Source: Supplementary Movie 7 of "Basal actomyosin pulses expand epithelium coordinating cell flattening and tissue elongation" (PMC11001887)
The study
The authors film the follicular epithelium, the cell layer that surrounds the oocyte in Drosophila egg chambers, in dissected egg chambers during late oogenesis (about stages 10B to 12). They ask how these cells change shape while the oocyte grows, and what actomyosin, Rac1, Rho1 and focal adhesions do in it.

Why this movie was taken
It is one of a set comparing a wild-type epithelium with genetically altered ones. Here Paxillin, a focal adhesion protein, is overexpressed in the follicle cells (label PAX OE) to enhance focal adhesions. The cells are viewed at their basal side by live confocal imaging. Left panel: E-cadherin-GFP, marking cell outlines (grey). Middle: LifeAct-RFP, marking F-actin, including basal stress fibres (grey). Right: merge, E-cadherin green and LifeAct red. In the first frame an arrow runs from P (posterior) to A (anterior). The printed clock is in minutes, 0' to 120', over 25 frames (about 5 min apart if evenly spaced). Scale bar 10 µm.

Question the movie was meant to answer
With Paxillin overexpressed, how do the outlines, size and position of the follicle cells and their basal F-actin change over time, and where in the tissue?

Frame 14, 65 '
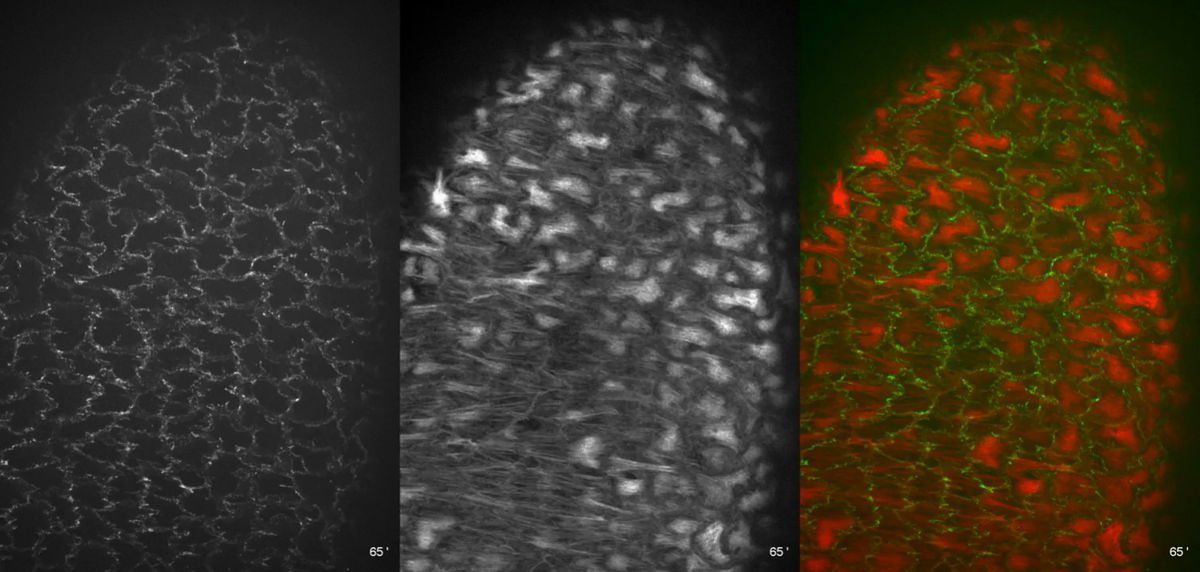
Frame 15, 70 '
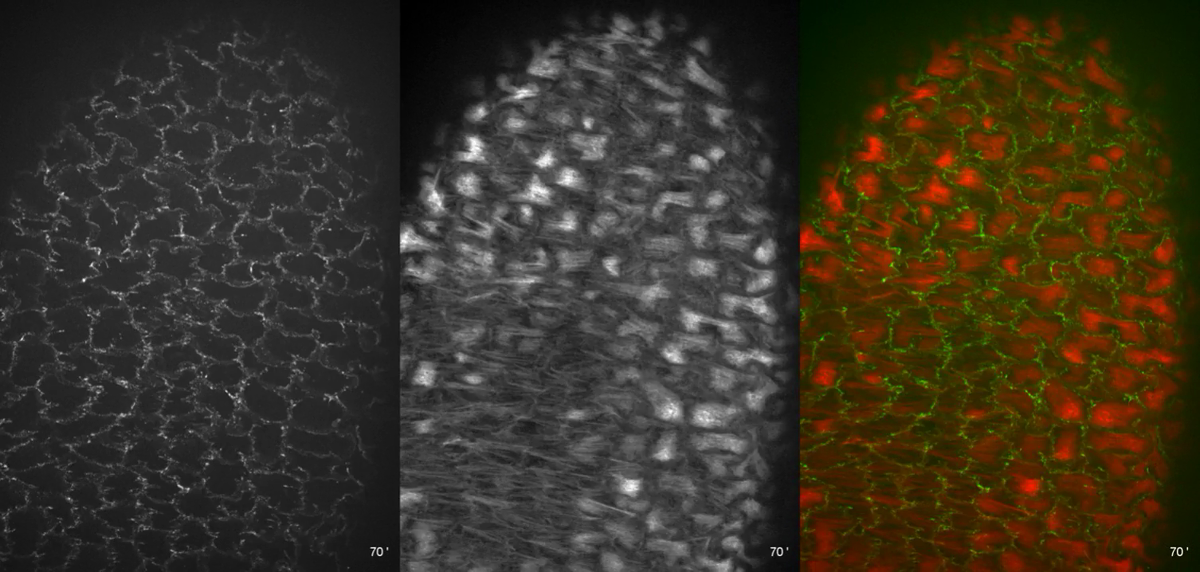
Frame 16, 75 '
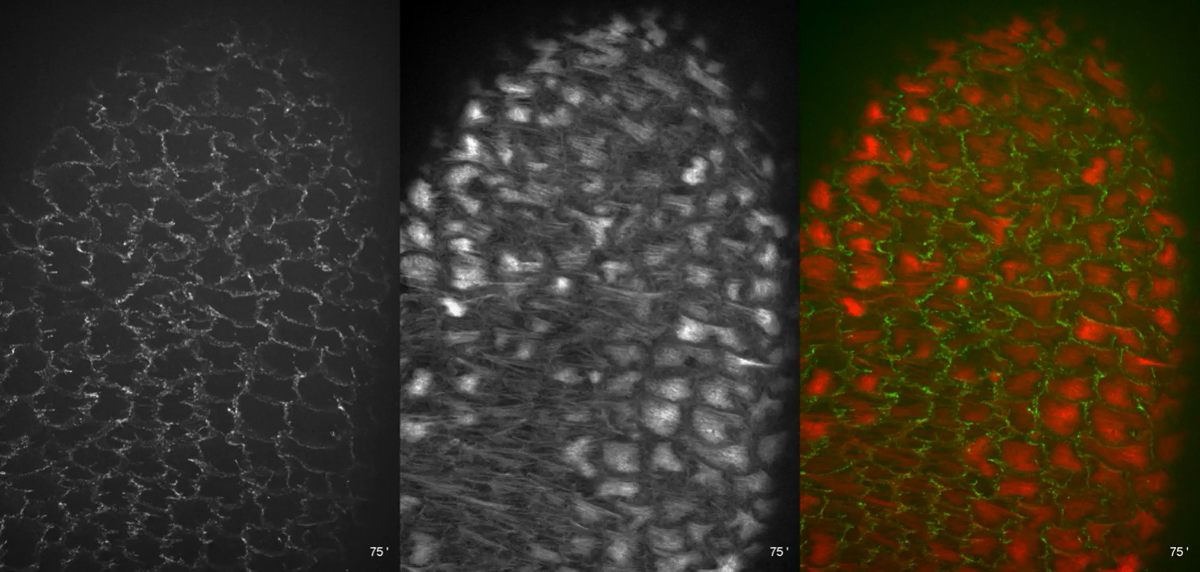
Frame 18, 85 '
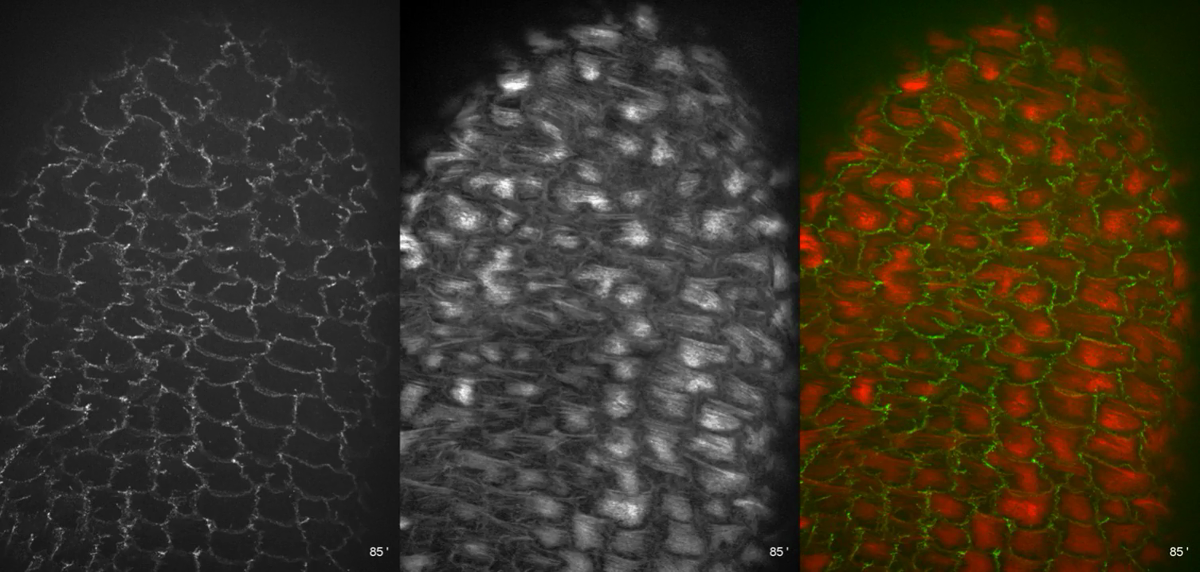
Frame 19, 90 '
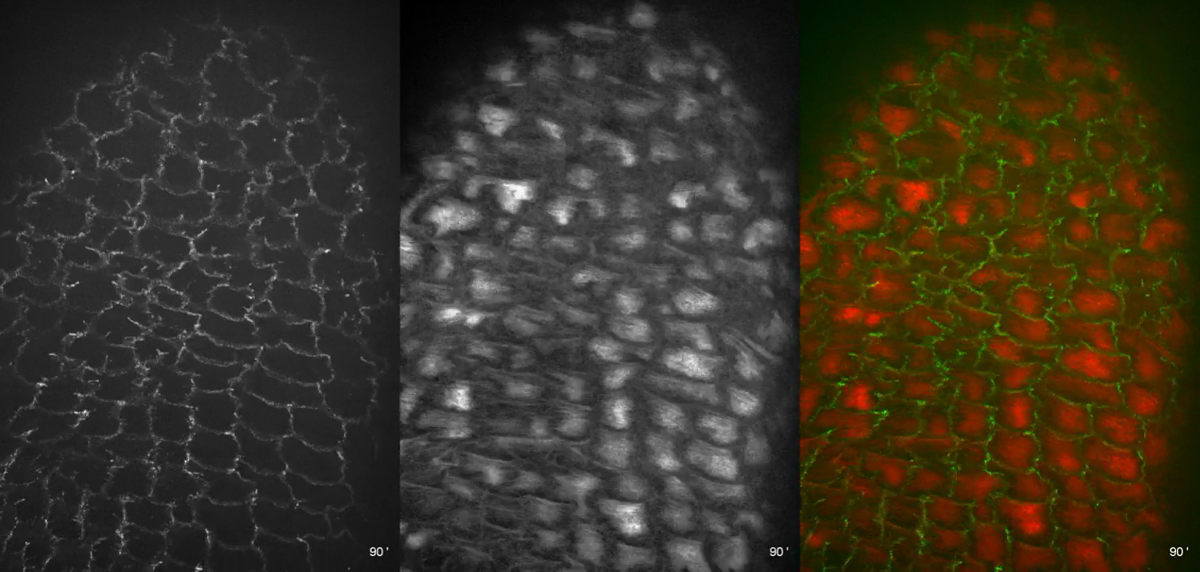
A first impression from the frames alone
Posterior cells spread while keeping strong basal actin blocks. Posterior outlines enlarge strongly from about 55-65' to 120', yet many of these cells still hold bright, compact or striated LifeAct blocks at the end. Stress fibre loss is therefore not needed for spreading here. My summary notes record posterior LifeAct falling relative to the anterior in the wild-type movie of this set but rising here. A reasonable guess is that Paxillin-reinforced adhesions retain or rebuild fibres, perhaps through Rho1, while another process drives spreading. Each genotype is one movie, and view, curvature and display scaling differ.

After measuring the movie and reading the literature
Egg-chamber cells spread while keeping basal actin
When an adhesion protein is overproduced, cells covering the back of the fly egg chamber enlarge and many keep bright actin bundles on their outer face; normal cells also spread with such bundles, and the authors had already measured both the extra actin and the extra area.

What could not be tested comes first: there is one PAX OE chamber, unmatched in stage to wild type, with display-scaled intensity and no Rho1, Talin or myosin channel. The cause cannot be read from this movie.

Late in Drosophila oogenesis, follicle cells flatten and spread from posterior to anterior as the oocyte fills. The first reader saw posterior cells with extra Paxillin enlarge while holding bright basal actin blocks, and inferred that stress-fibre loss is not needed for spreading, unlike wild type.

The observation holds in a narrowed form. Posterior outlines reach a median of about 230 µm² from about 134 µm² at the start. Of 19 growing posterior tracks, 15 end with central LifeAct at least equal to the rim; but only 10 keep 90% of their starting central signal, and centre/rim slips from 1.28 to 1.16. In the last, codec-blurred frame few cells have clearly brighter centres. Many cells keep blocks; the signal is not undiminished.

The wild-type contrast is mostly not about keeping fibres. Wild-type spreading cells are fibre-filled in Movie 4 and carry Talin-capped striated blocks in Movie 3. In Movie 4, 10 of 15 growing posterior tracks keep 90% of central signal, no worse than PAX OE. What differs is pattern: only 2 of those 15 end centre at least equal to rim. The posterior/anterior ratio does rise in PAX OE (0.79 to 1.25) and fall in Movie 4 (0.79 to 0.68), but most of the rise comes before the claimed window and Talin RNAi also rises. PAX OE cells rebuild rather than simply retain fibres: centres were dark at 40'.

The source paper reports the main result. Spreading cells maintain pulsatile basal actomyosin; Paxillin overexpression raises basal actomyosin, area and speed (Fig. 3). Supplementary Fig. 7a,b shows the blocks and about twofold more F-actin, Supplementary Fig. 4 shows wild-type blocks with high Rho1, and the model in Fig. 7d builds them in. The authors argue that fibres stabilise expansion and that nurse cell dumping drives spreading. The Rho1 guess has a precedent at stages 9-10 (PMC5399299).

A small leftover is that posterior-edge wild-type cells in Movie 4 end dim inside with bright rims and PAX OE cells do not. I give a Paxillin-blocked shift 0.12, because Movie 3 does not show clear clearing and stages differ. Overall: real, already reported and explained.

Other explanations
1. Curvature, focus or display scaling makes the posterior/anterior contrast (about 0.15 for the contrast, 0.03 for the blocks). For: near-constant frame brightness, bright shoulders, slight compression and one basal plane. Against: blocks also lie in outlines on the flat face; centre/rim ratio is independent of global scale.

2. A Paxillin-specific escape from stress-fibre loss (about 0.1). For: growing posterior tracks end centre >= rim in 15 of 19 PAX OE against 2 of 15 wild-type Movie 4; posterior-fifth ratio 1.31 to 1.16 against 1.03 to 0.78; posterior region ratio in wild type drops to 0.64-0.73; posterior-edge wild-type cells end dim with bright rims. Against: medial signal retention is no better in PAX OE (10 of 19 against 10 of 15); a bright wild-type rim lowers the ratio; Movie 3 keeps striated blocks; stage unmatched; one chamber each.

3. Pulses sampled every 5 min imitate persistence (about 0.15 as a contribution). The paper reports pulsatile actomyosin in spreading; a late block need not be the same block.

4. Posterior/anterior rise is specific to Paxillin: weakened (about 0.1), since it also rises in Talin RNAi, the opposite perturbation, and follows wave position and anterior decline.

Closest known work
Nearest: PMC11001887 (source, opened), same genotype, tissue, phase and result, quantified. It pools cells by phase; what is left is only the centre/rim pattern at the wild-type posterior edge.

PMC5399299 (opened): Paxillin overexpression raises basal Rho1, ROCK and myosin signals at stages 9-10, with Rho1 inhibition reversing the myosin and tissue-shape effects. Earlier stage, no spreading wave.

PMC7263567 (opened): integrin loss alters basal actomyosin and basal area; neighbouring control cells spread with re-oriented stress fibres. Loss of function, earlier stage.

PMC9752845 (opened): nothing on this point in the passages returned.

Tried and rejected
Whole-cell LifeAct in tracks (14 of 20 PAX OE, 17 of 18 wild type) was replaced as the main test by medial LifeAct, because whole-cell means include bright wild-type rims; medial counts are lower (10 of 19 and 10 of 15 raw; 10 of 19 and 12 of 15 tissue-relative). Absolute LifeAct over time: rejected, likely display normalisation. Area fold change from 65': rejected, over-segmentation. Posterior/anterior ratio as a Paxillin signature: rejected, Talin RNAi rises too. A first tracker returned no output. Repeated frames: none.

